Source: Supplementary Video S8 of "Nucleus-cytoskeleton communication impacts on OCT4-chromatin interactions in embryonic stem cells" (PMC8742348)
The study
The authors use confocal microscopy of live, undifferentiated mouse embryonic stem (ES) cells to describe how cytoskeletal filaments are arranged, and test whether disturbing them alters the shape of the nucleus and the behaviour of the transcription factor OCT4.

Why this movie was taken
It is a further example of the basic description of microtubules, with no drug treatment mentioned. Cells grown on coated coverslips were transfected with EB3-GFP, which binds the growing (plus) ends of microtubules and appears as small moving "comets", and with H2B-mCherry, a histone that marks the nucleus. The caption gives no colours; here EB3-GFP appears to be cyan and H2B-mCherry magenta. It is a single panel. Such movies are time-lapses of one optical section at 0.6 frames/s (about 1.7 s apart), 100 frames, about 167 s; this file has 98 frames. No clock or scale bar is visible in the frames seen.

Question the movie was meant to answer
Where are growing microtubule ends found in a live ES cell, and how do they move through the cell?

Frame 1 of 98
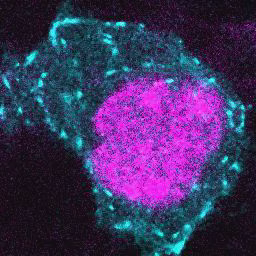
This mouse ES cell is in interphase and is adding tubulin at many microtubule ends at once. Microtubules grow mainly at their plus ends, where EB3 recognises the freshly added, GTP-like tubulin cap and lets go as that lattice matures. Each EB3-GFP comet therefore reports an end that is growing, while shrinking or paused ends and older lattice stay largely unmarked; the dim cytoplasmic haze is probably mostly unbound EB3. The movie will test where these ends travel, and whether they start from one centre or from scattered sites.

The large nucleus confines the microtubules to a thin cytoplasmic rim on most sides and a broader lobe on one side. Comets dot both, and some lie close against the nuclear edge. Many streaks run parallel to the cell margin, and at one corner of the lobe EB3 follows the bend, suggesting that microtubules curve along the cortex there. EB3 also concentrates in the narrow projection at the opposite end, where several ends may converge.

H2B-mCherry shows uncondensed chromatin with a few denser patches, probably chromocentres, and a nuclear outline notched toward the lobe. A centrosome could sit near that notch, but no radial array is evident, and one frame cannot give growth direction.

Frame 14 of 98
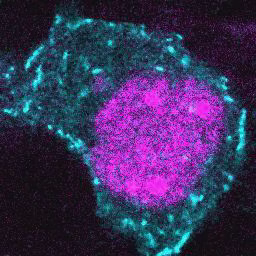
Over about 22 s, microtubule plus ends keep growing and being replaced while the cell outline and nucleus barely change. Inside the lobe, two comets can be followed over the first 10 s or so: one heads for the upper margin, the other for the lower, concave margin. That divergence hints at outward growth from the lobe interior, but does not locate an organising centre. EB3 streaks at the lobe corner turn and run on along the outer edge toward the extension, so microtubules there probably bend under the cortex and keep growing.

Beside the far side of the nucleus, the looped EB3 pattern gives way to a straight line along the margin. Ends enter this stretch from both directions, some from the lobe side and some from the projection side, so the line is probably a meeting place of oppositely oriented microtubules on closely spaced tracks. EB3 stays concentrated in the narrow projection.

A faint H2B-positive patch beside the nucleus becomes clearer, and the notch looks slightly shallower. The patch may be a nuclear protrusion or micronucleus; a slight focus shift could explain both changes.

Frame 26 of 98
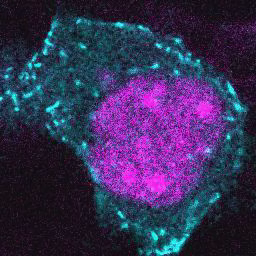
Plus ends repeatedly reach the same stretches of cortex and grow along them, so over these 20 s the cell edge acts as a guide as well as a destination. On the lobe's outer side, separate EB3 streaks give way to a beaded line hugging the margin. Its comets follow one another from the upper corner toward the extension, so several microtubules probably bend against the cortex and share a polarity there. Along the adjoining upper margin, traffic is two-way: some ends run toward the far side of the nucleus while others pass them heading for the corner. Where the lobe meets the extension, comets lie at various angles, yet most that can be followed move outward into it.

Beside the far side of the nucleus, the straight EB3 track persists for much of the interval, then its lower part breaks into faint spots while the bend above it stays bright: the route outlasts each growing end. EB3 spots also appear within the nuclear outline near that side and move outward toward the rim, probably on microtubules passing over, under or in folds of the nucleus.

The small H2B-positive patch persists, favouring a real structure over momentary focus change. No organising centre is evident.

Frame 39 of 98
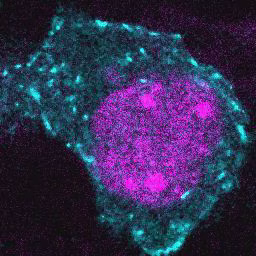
Microtubules here grow both along the cell edge and across the nucleus. On the far side, a file of EB3 comets runs down the margin past the nucleus toward the narrow projection, one behind another, so several microtubules there share a polarity. Along the lobe's outer margin, comets again move from the upper corner toward the extension, supporting the idea that plus ends keep growing after they bend under the cortex. Where the lobe meets the extension, comets keep replacing one another at mixed angles, although more of those that can be followed move outward than inward.

Farther down the far side, where the nuclear outline is slightly indented, EB3 spots inside it move outward and become a streak crossing into the cytoplasmic rim. This probably reflects growth over, under or through a groove in the nucleus. Two other comets follow the nuclear surface: one starts along the border under the lobe and heads toward the notch, the other slides along the lower border toward the projection. The nuclear surface may therefore also guide microtubules.

In the narrow projection, EB3 is patchy along the flank but stays strong at the visible end, where the projection leaves the field. The chromocentres barely move, the small H2B patch shifts only slightly, and no organising centre is evident.

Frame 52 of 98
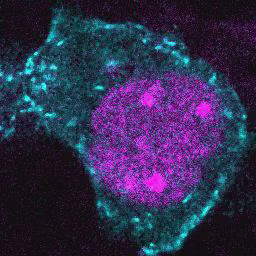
The nuclear surface now looks like a guide for microtubule growth as well as an obstacle. The comet that had started along the nuclear border under the lobe keeps going around the curve toward the notch for another 10 s or so, so its microtubule is probably bending to follow the nucleus. On the opposite border, one comet slides toward the projection and fades, and a second follows nearly the same path behind it, so the route is reused in the same direction.

In the narrow projection, EB3 spreads from the visible end into a long beaded line along the outer flank. Its comets run both ways: some arrive from the far side of the nucleus, while others climb back from the projection. Oppositely oriented microtubules therefore probably lie side by side under this cortex.

On the lobe's upper margin, a comet runs into a small point of the cell edge, and EB3 reaches toward its tip. Where the lobe meets the extension, comets lie at mixed angles, but nearly all that can be followed head out into the extension. A brief ring of EB3 disperses within seconds, more like chance crossing or curving ends than a stable nucleation site. The cell shape and chromocentres scarcely change, so this remodelling is largely confined to the microtubules, still without a visible organising centre.

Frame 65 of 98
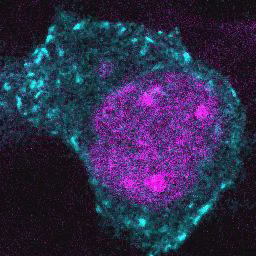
Plus-end growth is spreading where the lobe meets the extension: EB3 comets that had formed strands along both edges now also occupy the cytoplasm between them. Their angles stay mixed and their clusters reshuffle within seconds, yet those that can be followed mostly head outward. Along the concave margin, comets move steadily from the nuclear notch toward the extension, so the cortex is one supply of these ends. The lower edge there also becomes less distinct, so slight spreading or a focus shift may contribute.

Near the nucleus, one comet advances to the lobe-facing border and is gone within a few seconds; its end may have stopped growing or left the section. On the far side, a streak again crosses the nuclear outline toward the rim, and another beside the upper chromocentre suggests growth over or under the nucleus, or in a fold.

The narrow projection's long EB3 line stays nearly continuous, though thinner and more beaded by the end. One comet can be followed along it away from the projection's visible end, past others moving toward it. On the lobe's upper margin, comets again enter the small point, which becomes clearer; they need not have caused it. The H2B patch draws slightly away from the nucleus and the gap between them darkens, which favours a separate body over a protrusion in this plane.

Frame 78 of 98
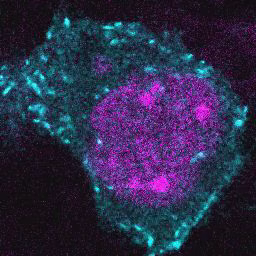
Growth along the lobe's outer margin now runs both ways. EB3 builds up along that edge and the brightest cluster shifts toward the extension over about 10 s, then dwindles to a few spots, while other comets climb the same edge to the upper corner, where EB3 also brightens. The cortex here thus carries microtubules of both polarities, and many ends probably pause, shrink or leave the section at about the same time. Where the lobe meets the extension, another brief EB3 ring disperses and gives way to parallel streaks, again arguing against a stable nucleation site there.

In the narrow projection, the outer line thins and fills in again, at times as two rows. The comet moving away from the visible end continues up the flank toward the far side of the nucleus, while others run down past it. Comets on the opposite flank move toward the projection's end, so growth enters it along both sides. On the far side, EB3 gathers at a corner as the margin becomes more angular; whether growth helps shape it is unclear.

EB3 spots recur at the lobe-facing nuclear border, near the H2B patch. They could mark a shared route or a nearby origin, but no radial array appears. A streak inside the nuclear outline, at the indented far side used before, probably follows a groove or lies over or under the nucleus.

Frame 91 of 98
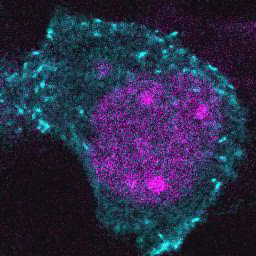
Plus-end growth now redistributes around the far side of the nucleus without the cell's overall form changing much. EB3 that had gathered at the angular corner thins as comets move on from it along the margin toward the narrow projection, and the corner rounds. Other comets climb from the projection toward them, so this margin again carries ends of both polarities. The rounding accompanies EB3 loss, but cannot show that growing ends had supported the corner.

The projection's long outer line develops gaps and comets dwindle on its opposite flank, yet its visible end stays rich in EB3, sometimes as side-by-side streaks. Growth therefore keeps being renewed or delivered there, or just beyond the field.

Beside the upper chromocentre, a comet seems to advance across the nuclear outline toward the outer rim, probably over or under the nucleus; nearby comets later form rows along both nucleus and cortex. Lower on the far side, streaks once more cross outward where the nuclear outline is indented, so this crossing is a reused route. At the lobe-facing border, an EB3 spot lingers for several seconds, then fades without producing a visible radial array, so it gives little evidence for a centrosome.

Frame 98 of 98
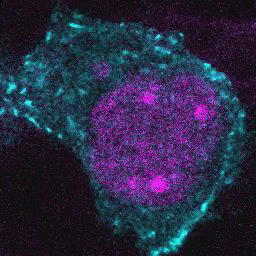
Plus ends are again lining up along the cell's edges, and the movie closes with routes re-forming while individual ends turn over. Where the lobe meets the extension, a compact EB3 cluster at the lower edge opens within about 8 s into a file of comets along the concave margin, and comets on that margin are moving toward the extension. Crossing ends probably dispersed or bent onto a shared cortical path, which again argues against a fixed nucleation site. Higher in the same region, a streak also shifts toward the extension, so growth is entering it from both edges. On the lobe's upper margin, a short-lived EB3 cluster forms beneath the small point and breaks into separate streaks.

On the far side, scattered comets give way to a beaded line between nucleus and cortex, and the projection's outer line fills in again up to its EB3-rich visible end. Most comets that can be followed there now run toward the projection, which supports growth past the nucleus into it.

The chromocentres and H2B patch hardly move. Across the movie, growing ends favour cortex, nuclear border and narrow extensions; no single radial array appears in this section, but a centrosome could lie outside it.

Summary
This interphase mouse ES cell keeps its shape for about 160 s while its microtubules grow continuously. EB3 binds the fresh tubulin cap at growing plus ends, so each comet reports an end for as long as it grows. From the start, comets lie in the thin rim around the nucleus, in the broad lobe and in the narrow projection, and within 20 s some turn at the lobe corner and continue along the cortex. From about 25 s, comets repeatedly cross the far side of the nuclear outline, and between about 50 and 80 s one follows the nuclear border toward the notch. A long beaded line along the projection fills in by about 75–80 s, stays nearly continuous until about 115 s, then thins and refills before recovering by 162 s. Growing ends are therefore short-lived, while the routes are reused, probably because cortex, nucleus and perhaps older microtubules steer new growth. The chromocentres barely move. H2B falls to about half, probably through bleaching, so this is not evidence of chromatin change.

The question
The movie answers this well in this section. Growing ends occur throughout the cytoplasm and are concentrated along the cortex, where the lobe meets its extension, and in the projection (frames 1, 26, 52, 78 and 98). Some lie at the nuclear border or within its outline (frames 26, 52 and 78). Many can be followed along these routes, typically covering a distance equal to the nuclear diameter in about 75–120 s. They move outward from the lobe into the extension, along the concave margin from the nuclear notch toward the extension, and down the far side toward the projection. The lobe's upper and outer margins and the projection's outer flank carry traffic both ways, so oppositely oriented microtubules share the cortex. Headings part at two stretches of cortex, beside the notch and at the shoulder of the lobe, rather than from one centre. This fits dispersed origins, as in 3T3 fibroblasts, where few growing ends start at the centrosome (PMC6698575), but a single section cannot exclude a centrosome elsewhere.

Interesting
1. The projection repeatedly refills an EB3 line along its outer flank (frames 26, 52, 78 and 98), with ends moving both toward and away from its EB3-rich visible end. Two-way tracks could deliver and retrieve cargo, or the projection could contact a neighbour; its true tip lies outside the field. I am confident of the recurrence and the two-way growth, but not of the function. Label all tubulin alongside EB3, image a wider field faster in three dimensions, and cut the tracks with a laser.

2. A small H2B-positive patch beside the nucleus is visible from about 13 s to the end. It shifts relative to the nucleus, the gap between them darkens by about 107 s, and it dims less than the nucleus, perhaps because it moves further into the section. It could be a micronucleus, which would suggest an earlier segregation error, a protrusion connected outside this plane, or mCherry collected in a lysosome. I am moderately confident that it is a separate body. A z-stack with DNA, lamin B1 and lysosome labels would separate these options.

3. EB3 streaks repeatedly cross the nuclear outline outward at the same indented stretch of its far side (frames 26, 61, 78 and 86). Microtubules may run in a groove there, or simply pass above or below the nucleus. The study's companion 3D views of other ES cells show labelled microtubules lying along furrows of the nucleus, so I have moderate confidence in grooves, but not that microtubules cause them. Test with high-resolution z-stacks of EB3 and lamin, then depolymerise microtubules and see whether any grooves relax.

